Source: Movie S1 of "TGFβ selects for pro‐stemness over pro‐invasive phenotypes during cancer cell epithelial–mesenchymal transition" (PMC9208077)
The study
The authors built a fluorescent reporter line from Py2T mouse breast cancer cells to follow epithelial and mesenchymal states in living cells, and use it to study how the cytokine TGFβ affects cell behaviour in 2D culture, in 3D mammospheres and in transplanted animals.

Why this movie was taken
It is part of the basic description of the reporter line in 2D culture. The cells stably carry tdTomato (called RFP, shown red) driven by the mouse E-cadherin promoter, so red reports activity of this epithelial gene promoter; the red protein is expressed throughout the cell. Red is overlaid on a grey transmitted-light image. Cells were grown on a glass-bottom dish and treated with 5 ng/ml TGFβ1. Single panel, one field, Leica TCS SP8 microscope, one image every 15 min. The stated total is 48 h; the printed clock (days:hours:minutes:seconds) runs from 0 to about 44 h 45 min. No scale bar is shown.

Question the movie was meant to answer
What happens to the reporter signal, and to the shape and arrangement of the cells, over about two days with TGFβ1?

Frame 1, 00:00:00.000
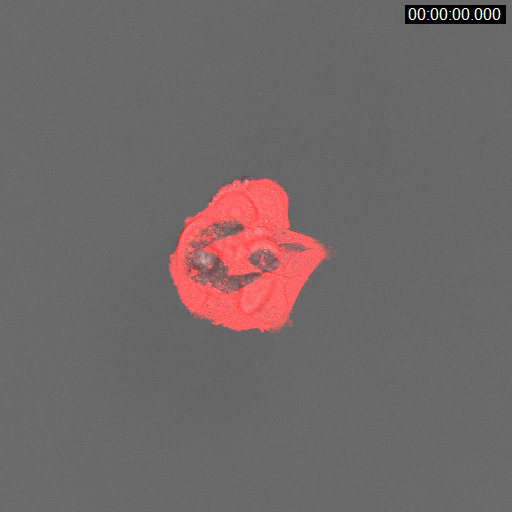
These Py2T breast cancer cells begin as an epithelial colony: a handful of cells packed into one compact island, surrounded by bare glass. In epithelial cells generally, E-cadherin on neighbouring membranes binds across the contact and couples through catenins to actin, holding the cells together as a sheet. Here tdTomato fills most of the island, including the oval nuclei, so the E-cadherin promoter is active or was recently. The reporter shows promoter output, not E-cadherin protein at junctions, and the signal is nearly uniform and probably close to display saturation, so modest differences between cells would be hidden.

The colony margin is mostly smooth and rounded, with short ruffles and one tapered corner where a cell protrudes. Some interior patches lack reporter; they could be low-expressing cells, thin or out-of-focus regions, or dying material, and this frame cannot decide.

The experiment adds TGFβ1, which in other epithelia acts through Smads to induce Snail and Zeb repressors that silence the E-cadherin gene, loosening junctions and favouring elongated, motile cells. tdTomato is a stable protein, so its fading should lag behind promoter shutdown, by dilution through growth and division as well as degradation. Shape could therefore change before the signal does.

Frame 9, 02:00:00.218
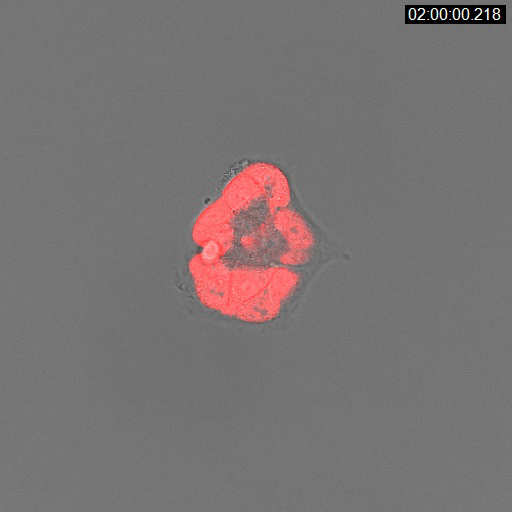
The cells remain one colony on an almost unchanged footprint, so what shifts is mainly the level at which they are seen. tdTomato has drawn back from the edge, while transmitted light shows thin, nearly reporter-free lamellae and a tapered protrusion still reaching past it, and nucleoli now stand out in the cell bodies. An optical section moving up from the flat cell bases into thicker cytoplasm would give all of this, although some gathering of the bodies is possible.

The reporter-poor patches have merged within about an hour into a central area ringed by intense cells. It is not empty: it carries weak, grainy signal, roughly a fifth of its neighbours' but clearly above bare glass, and meets them along sharp borders in the same section. That favours one or more low-expressing cells over a fluid space or simple blur. A difference present at two hours would be too early for TGFβ1 to have created by silencing a stable reporter. A small rounded body, first inside the colony, now carries reporter and sits in a notch between neighbours at the margin, possibly a dying cell being squeezed out.

Two hours is too short for a stable protein to report E-cadherin promoter shutdown, and without an untreated control these early shape changes cannot be assigned to TGFβ1.

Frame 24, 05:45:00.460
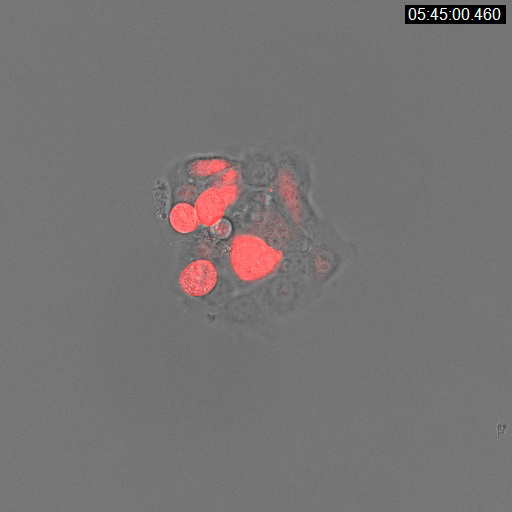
The colony is flattening and proliferating while staying together; its footprint is about one and a half times the starting one. A margin cell rounded up by 03:15 with a dark central band, probably its metaphase chromosomes, and was two small daughters by 03:45, which respread and almost lost visible reporter by 05:00. A second margin cell gave a daughter pair at 04:15. The large intense round cell of 05:30 has probably just divided too, since a much smaller round body now lies there, and another rounded cell has a metaphase-like band.

Most cells show only faint tdTomato, but promoter shutdown is unlikely to explain this: a stable protein cannot vanish within an hour. Cells probably drop below the confocal section as they spread or focus shifts, while mitotic rounding lifts them into it. One dim cell at the margin, apparently the one now rounded, became bright within 45 minutes, supporting this. The reporter-poor centre is different: a grainy, faint cell keeps its place beside an intense neighbour from about 02:30, so at least one cell probably holds little reporter.

The small rounded body has become refractile and lost most reporter amid bleb-like fragments, strengthening the case for cell death. Spreading could reflect early TGFβ1 action, but no scattering is evident.

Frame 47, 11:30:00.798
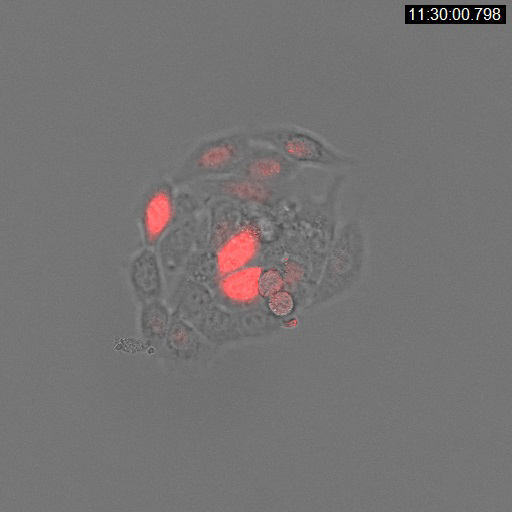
The colony keeps proliferating and spreading while its cells rearrange without scattering; it now covers about two and a half times its starting area. Paired round daughters appear at 06:00, 07:30, 08:30, 10:15, 10:30 and 11:15, so TGFβ1 has not stopped the cycle, as expected for Py2T cells, which showed no significant arrest in earlier work [PMC3492491]. Some margin cells have become elongated, one with a tapered tip, and seams between neighbours are clearer. This may be early junction and actin remodelling, but contacts persist and edge cells in untreated colonies also stretch.

The reporter truly differs between cells. Around 09:00 a large, grainy, weakly positive cell lies in the same section as intense neighbours, with sharp borders between them. It rounded while still dim at 10:00 and gave a dim pair at 10:15, just before a bright pair formed elsewhere at 10:30. A second dim cell then rounded at 11:00, and its dim daughters are the pair now visible. The grainy cell resembles the faint central one seen since about 02:30, so this low content probably predates any promoter silencing by TGFβ1. In flat cells, residual signal centres on the nuclear region, usually the thickest part, so cell height still confounds brightness.

The large bright central body is now two adjoining cells, through division or because two had overlapped. Refractile remnants persist nearby, consistent with earlier death.

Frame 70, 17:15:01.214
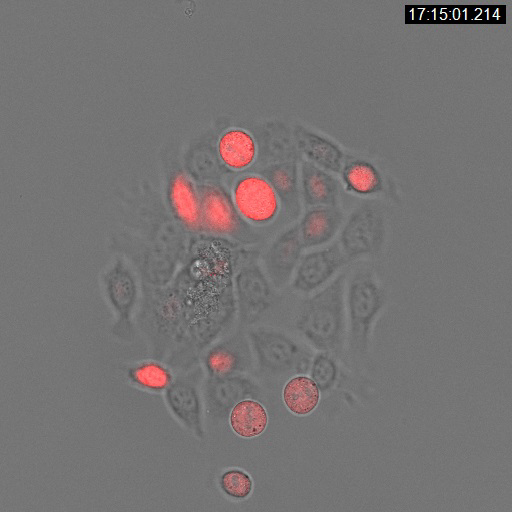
The colony is loosening at its edge as it grows to nearly four times its starting area, and several margin cells now taper away from their neighbours, an early shift toward mesenchymal shape, though most interior contacts persist. At 15:15 a rounded cell with a metaphase-like band lay just off the colony edge and divided there by 15:30, and one compact cell lies apart now; such cells may have migrated out, detached or drifted in. TGFβ1-driven junction and actin remodelling probably contributes, but crowding from proliferation would also spread the colony.

Division continues, with daughter pairs at 12:00, 15:30, 16:15 and 16:30. A bright margin cell gave two similarly bright daughters by 16:15. Rounded cells offer a fairer reporter comparison, since rounding largely equalises height: two are intensely tdTomato-positive and two much dimmer, at least one with a central band suggesting metaphase chromosomes. Reporter content therefore differs between cells, although this alone cannot distinguish promoter decline from inherited variation.

One dim round cell became dark-edged from about 14:30 and shrank into granules by 16:15, consistent with death. Other dim cells divide normally, so low reporter does not by itself mark damage.

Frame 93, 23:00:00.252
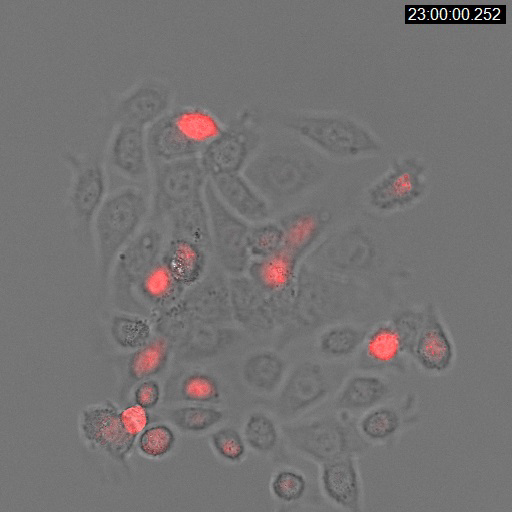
The colony is now giving way to a loose population of individually moving cells, the clearest mesenchymal-like change so far. Gaps separate many cells in its lower half and along its margin, while the upper interior still holds seams between neighbours. Scattering is therefore partial. TGFβ1-driven junction weakening and actin remodelling probably contribute, but without a control, motility and growth could too. Elongation is reversible: long processes at the margin around 21:00 had largely gone an hour later, which suggests cycles of protrusion and retraction rather than a fixed spindle shape.

Proliferation continues, with two round, touching daughters, equally rich in tdTomato, at 22:00. Such inheritance can keep reporter high in a lineage even if its promoter has weakened. Several compact or rounded marginal cells are now only faintly positive beside intense ones, strengthening the case for real differences in content. Promoter decline in some cells is plausible, but flat cells remain unreliable. Granular, refractile remnants indicate that death accompanies growth.

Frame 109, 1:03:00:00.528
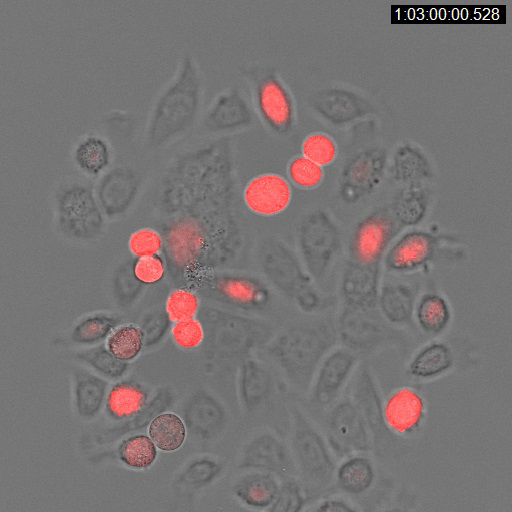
The cells go on dividing even as they separate, so loss of cohesion and proliferation run in parallel under TGFβ1. By 27 h, gaps have opened through much of the former upper interior too, where seams held earlier. Cells keep shifting between tapered and compact shapes, so most behave as motile individuals with brief contacts rather than as fixed spindles.

Reporter-rich and reporter-poor cells both divide. Two intense cells at 26:15 probably gave two of the three bright daughter pairs now visible, while a dim round cell had divided by 24:15. Sisters largely match, as expected when they share tdTomato at cytokinesis; this halves each cell's amount but not its concentration, which falls only as cells grow without equal synthesis. Sharply outlined round cells still range from faint to intense, so reporter content truly varies between lineages. The intense cells argue against uniform reporter loss, but stable protein could outlast promoter shutdown. Granular remnants persist centrally.

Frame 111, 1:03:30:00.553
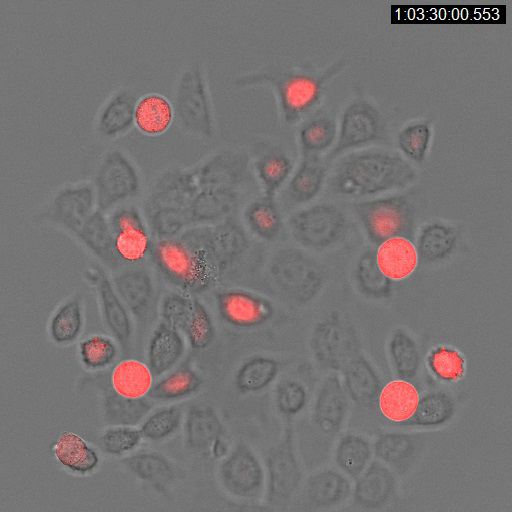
The cells are moving through mitosis quickly, and this shows how strongly shape governs the visible reporter. The large oval cell beside the upper bright pair, probably in anaphase at 27:00, had split into two equally bright daughters by 27:15. By 27:30 all four small cells there had respread and showed only weak tdTomato. A stable protein cannot disappear that fast, so flattening has most likely lowered them out of the optical section. The reverse occurs at the upper-left margin: a flat, faint cell rounded within 15 minutes and is now bright, with a dark band suggesting metaphase chromosomes. Another margin cell rounded and brightened on the opposite side.

Many faint flat cells may therefore still be reporter-rich. The dim round cell at the lower left also divided; its daughters were dim while still round, so genuine differences in content remain likely.

Fresh daughters have small bleb-like bumps, common as the cortex relaxes after mitosis, and need not be dying. Scattering is little changed.

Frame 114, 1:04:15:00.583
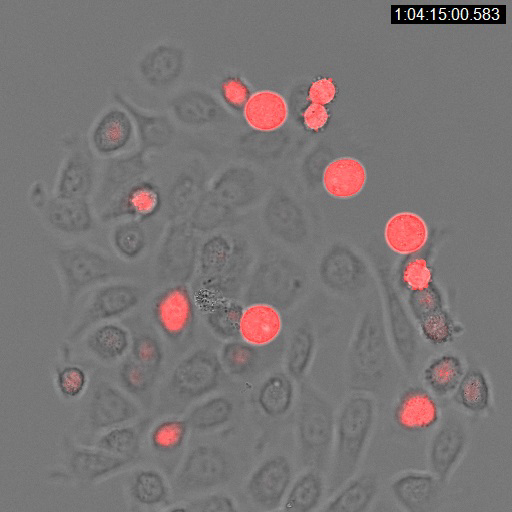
The cells keep cycling rapidly, and one division looks abnormal. The round cell near the lower-right margin split into three small, bright bodies by 27:45, suggesting tripolar mitosis, a known error in cancer cells with extra centrosomes. By 28:15 a single blurred bright body lies there; the lobes may have fused back after failed cytokinesis, or may simply be overlapping.

Other divisions look ordinary. The lower-left mitotic cell had two daughters by 27:45, now spread and dim. Near the upper-right margin, a cell round at 27:45 and elongated by 28:00 is now two blebbing daughters. Its neighbour went from flat and faint to bright and round in 30 minutes, too fast for promoter-driven accumulation, so rounding probably revealed existing tdTomato. Four intensely positive round cells now show that substantial reporter persists after 28 h, although its stability leaves current E-cadherin promoter activity unknown.

Tapered cells and wide gaps remain, so scattering continues alongside proliferation.

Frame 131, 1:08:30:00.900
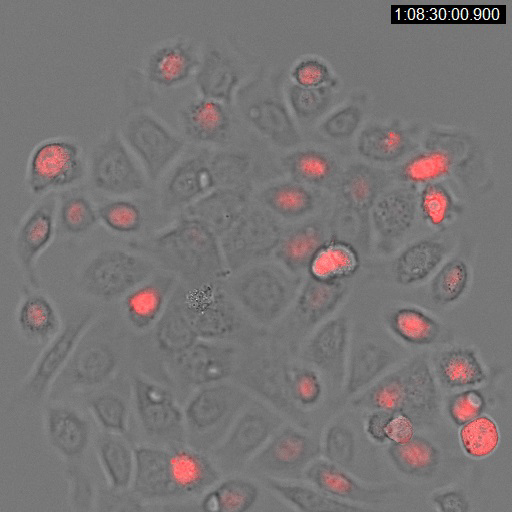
The cells leave a cluster of divisions and return largely to a spread, migratory state, so their population grows while scattering over more glass. Most of the intense round cells of 28:15 have divided or respread, and by 32:30 just one large round cell stands out, at the lower-right margin. Spindle-shaped and tapered cells reach out along the left edge, although many interior cells still touch, so this remains partial mesenchymal conversion.

Dim round pairs, probably fresh daughters, appear at 29:00 and 29:45 beside equally round, intense cells. This again points to real differences in tdTomato content, with promoter decline in some lineages plausible but unproven. Elsewhere the reporter shows mainly over the thick nuclear region, and some faint cells may just be thin.

The suspected tripolar division appears to leave two unequal, adjoining reporter-positive bodies by 28:45–29:00 rather than three cells, which fits partial fusion after failed cytokinesis, though overlap remains possible. A bright pair formed near the upper margin at 28:30, and from about 29:15 a refractile, reporter-rich body there stays rounded while moving inward over flat neighbours for some three hours. Ordinary daughters respread within an hour, so it is probably weakly attached or dying. Granular remnants persist centrally.

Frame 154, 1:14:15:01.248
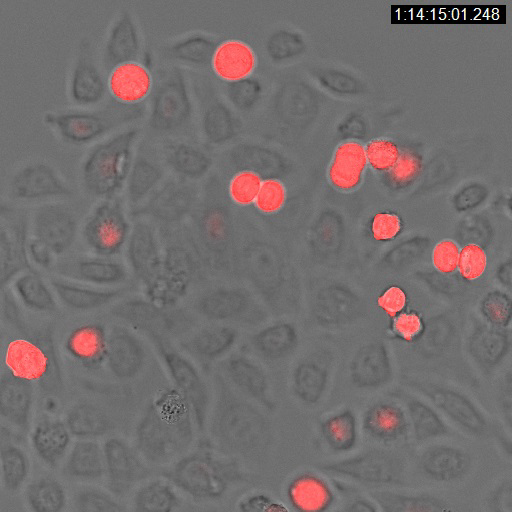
Cells with almost no tdTomato are now completing division, the best evidence so far for real reporter loss or absence. At 36:15 a sharply outlined round cell carried almost none, and by 36:30 it was two equally empty daughters, while a moderately positive neighbour divided beside it. A second nearly reporter-free cell, rounded at 37:00 and cleaving at 37:15, gave two more empty daughters by 37:30. Rounding should have exposed any reporter present, so not all dim flat cells hide a full pool. Prolonged E-cadherin promoter silencing plus dilution by growth fits, though a low-expressing lineage remains possible.

Content is graded rather than simply high or low: moderate round cells at 36:15 and 37:15 also divide. Intense lineages persist too. A bright round cell with a vacuole-like inclusion split into two equally bright daughters by 37:45, one keeping the inclusion, and a bright pair formed in the interior by 38:15. Smaller, irregular bright cells nearby may be post-mitotic or dying.

Most flat cells now show little signal, but thinness or focus may exaggerate that loss. Tapered, separated cells dominate much of the margin, although interior contacts remain, so the mesenchymal shift is still uneven.

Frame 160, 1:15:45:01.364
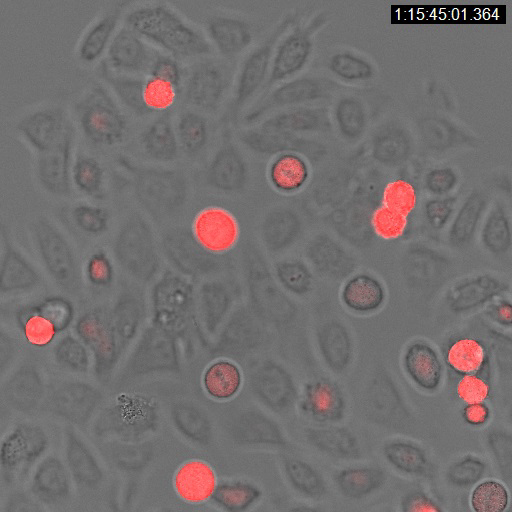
The dividing cells show a wide range of tdTomato content, from faint through intermediate to intense. By 39:45 about five sharply outlined round cells, probably in or near mitosis, are faint or moderate, beside two intense ones. Such a continuum is expected if cells silence the promoter at different times and dilute stable reporter by growth; inherited differences remain possible.

Reporter-rich cells also keep dividing. Near the upper right, one cell is sharply round at 39:15, two daughters at 39:30 and blebbing at 39:45, when its relaxing cortex probably begins respreading. Centrally, a flat, faint cell became large and intense within 15 minutes, too fast for synthesis. Conversely, the earlier central daughters faded by 38:45 as they flattened, so dim spread cells still cannot be scored reliably.

Several upper-margin cells are now long and tapered, extending thin processes outward, which supports continuing mesenchymal change; interior neighbours still touch.

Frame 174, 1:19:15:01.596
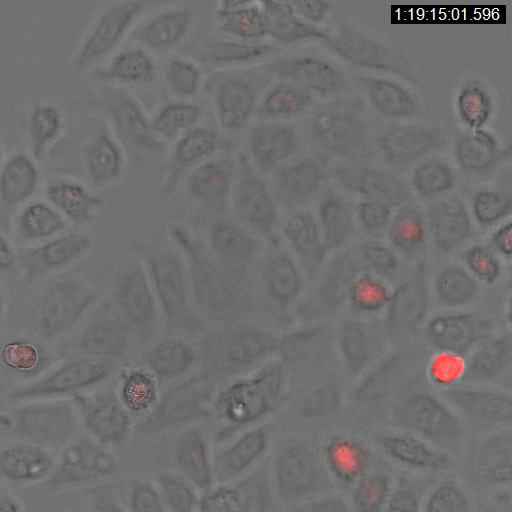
The cells have come out of a cluster of divisions and spread again, so most of the drop in visible tdTomato reflects shape rather than sudden reporter loss. Across the field the signal falls by more than half between 40:00 and 41:00. In that hour the intense central cell, split into two bright daughters at 40:00, flattens and fades, too fast for a stable protein to be degraded. Near the upper right another reporter-rich cell became a bright pair by 40:30. These two stayed rounded and ragged, still intense, for almost two hours before dimming by 42:45, much slower to respread than their neighbours.

Three of the faint or moderate round cells seen at 39:45 also divided by 40:15, confirming that they were mitotic. Their daughters were weaker than the intense pairs while still round, so reporter-poor lineages are real and proliferating, and another weakly positive cell divided by 43:00. This fits E-cadherin promoter silencing followed by dilution, though one intense cell shows the outcome is still uneven.

Cells have drawn apart on the left, leaving a broad gap, and long spindle cells line the upper margin. This extends the mesenchymal shift, while interior contacts remain. The long-standing clump of granular remnants now coincides with a faintly positive, compacted cell, which may lie under it or have taken it up.

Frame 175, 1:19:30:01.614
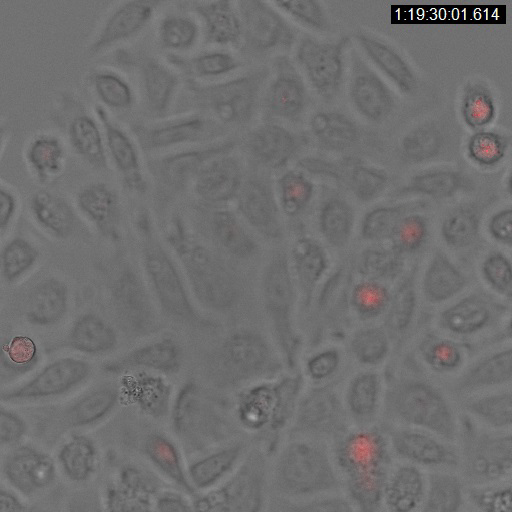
The cells continue to scatter, and height changes keep switching visible tdTomato on and off. The most intense cell near the right margin has probably become the flatter, much dimmer cell now at its place: respreading would lower reporter out of the optical section, whereas the stable protein cannot disappear in 15 minutes. Conversely, two touching cells at the upper right are now both compact and positive, although both were spread and nearly reporter-free at 43:00 and one still was at 43:15. They were already separate cells then, so they are loosening their attachment or perhaps preparing to divide, and are not fresh daughters.

A tapered cell near the lower left retains reporter, so elongation can precede tdTomato loss. The granular clump is again free of reporter now that the faintly positive cell beneath it has flattened; it is old remnant material rather than a cell that has just broken up.

Tapered cells, gaps and interior contacts all remain, so the mesenchymal shift is still partial.

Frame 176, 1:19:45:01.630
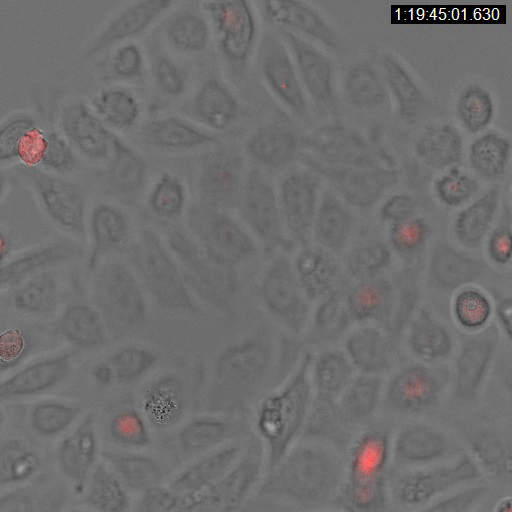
The cells keep switching between spread and rounded forms within 15 minutes, and visible tdTomato follows those shape changes in both directions. The upper-right pair has dimmed together and lost its compact outline without dividing, so these two cells had only drawn in briefly and are respreading. Near the right margin, a flat, seemingly reporter-free cell, probably the one with an inclusion, has become sharply round, probably entering mitosis, and now shows moderate signal. This is too fast for new E-cadherin promoter output to explain, so some apparently negative spread cells still hold reporter.

The lower-right neighbours make the same point: one positive cell has almost lost its signal while a nearby flat cell has gained it. At the upper left, a compact, faint cell is now intense and ragged, perhaps lifted by rounding or detachment.

Tapered cells, gaps and interior contacts all remain, so the mesenchymal shift is still partial, with no clear net change in scattering.

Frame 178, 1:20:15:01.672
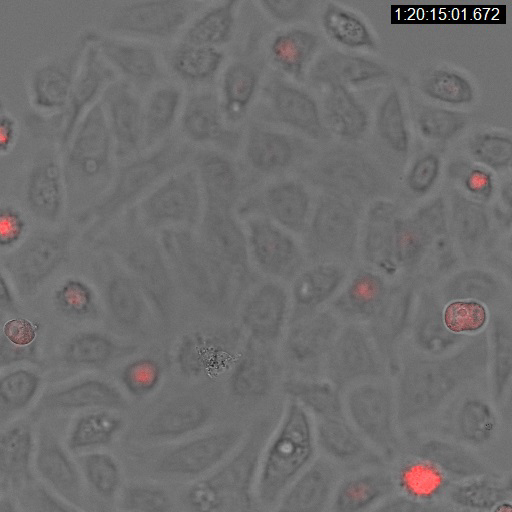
The cell near the right margin is completing the mitosis suspected last time. It stayed round through 44:00, and by 44:15 it has elongated, with a dark band toward each end and a slight waist, consistent with separated chromosomes in late anaphase and the start of furrowing. Its tdTomato is moderate and evenly spread, so both daughters should inherit similar reporter; its inclusion still lies between the chromosome masses. This shows that cells still cycle after 44 h with TGFβ1.

A lower-left cell, probably the same one throughout, dims by 44:00 and recovers by 44:15. Such reversal cannot be promoter silencing and recovery, so changes in height or focus are the likelier cause. A neighbour below the dividing cell fades throughout, probably for the same reason. The lower-right cell remains intense and has become compact and ragged; at least one reporter-rich cell persists.

Most spread cells show little signal, and tapered cells still coexist with interior contacts, leaving the mesenchymal shift partial. The clump of granular remnants stays compact and free of reporter among living neighbours.

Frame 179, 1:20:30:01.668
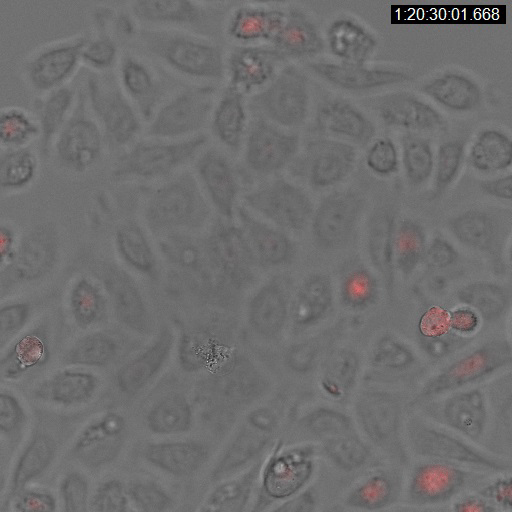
The cell near the right margin has carried its division into two daughters, still joined at a narrow waist, so furrow ingression took less than 15 minutes. The daughters do not look equal, as I had predicted: one is larger and richer in tdTomato, while its smaller sister is dimmer. The sister's blurred, dark-edged outline and halo suggest it sits at another height, so focus probably explains much of the difference, though unequal cytokinesis remains possible.

Below the pair, a spindle-shaped cell now shows reporter around its nuclear region where little was visible before. New synthesis is too slow for this, so it probably already held tdTomato, another sign that mesenchymal shape can precede reporter loss. The lower-right intense cell has spread and dimmed, again most likely by flattening.

The large vacuolated tapered cell has withdrawn its processes and become oval and sharply outlined, perhaps rounding for mitosis or detaching. Its retraction shows that elongation remains reversible, while gaps and interior contacts persist among other cells.

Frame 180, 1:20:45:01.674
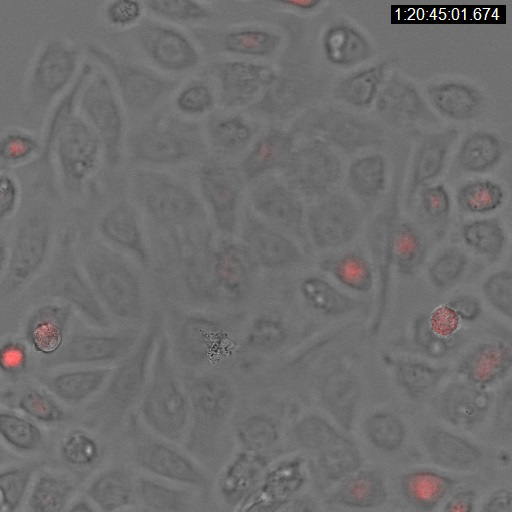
The cells end the recording scattered but not fully separated: long spindle cells and gaps lie among interior neighbours that still touch. In earlier work TGFβ1 scattered Py2T cells within a day, while E-cadherin protein declined over seven [PMC3492491], so a partial state with uneven reporter fits this stage.

Where the two daughters were joined, a round, reporter-positive cell now sits beside a small, flatter, nearly reporter-free one. If these are the sisters, uneven respreading explains their contrast at least as well as unequal cytokinesis. The oval vacuolated cell has given way to two adjoining ragged bodies, possibly daughters, though detachment or overlap would look similar.

Compared with the intensely positive starting island, most spread cells now show little tdTomato, with a few brighter exceptions. Together with the reporter-poor round cells seen earlier, this fits uneven E-cadherin promoter silencing and dilution, exaggerated by flattening. Some cells were already weak in the first hours, however, and without an untreated control TGFβ1's contribution remains an inference.

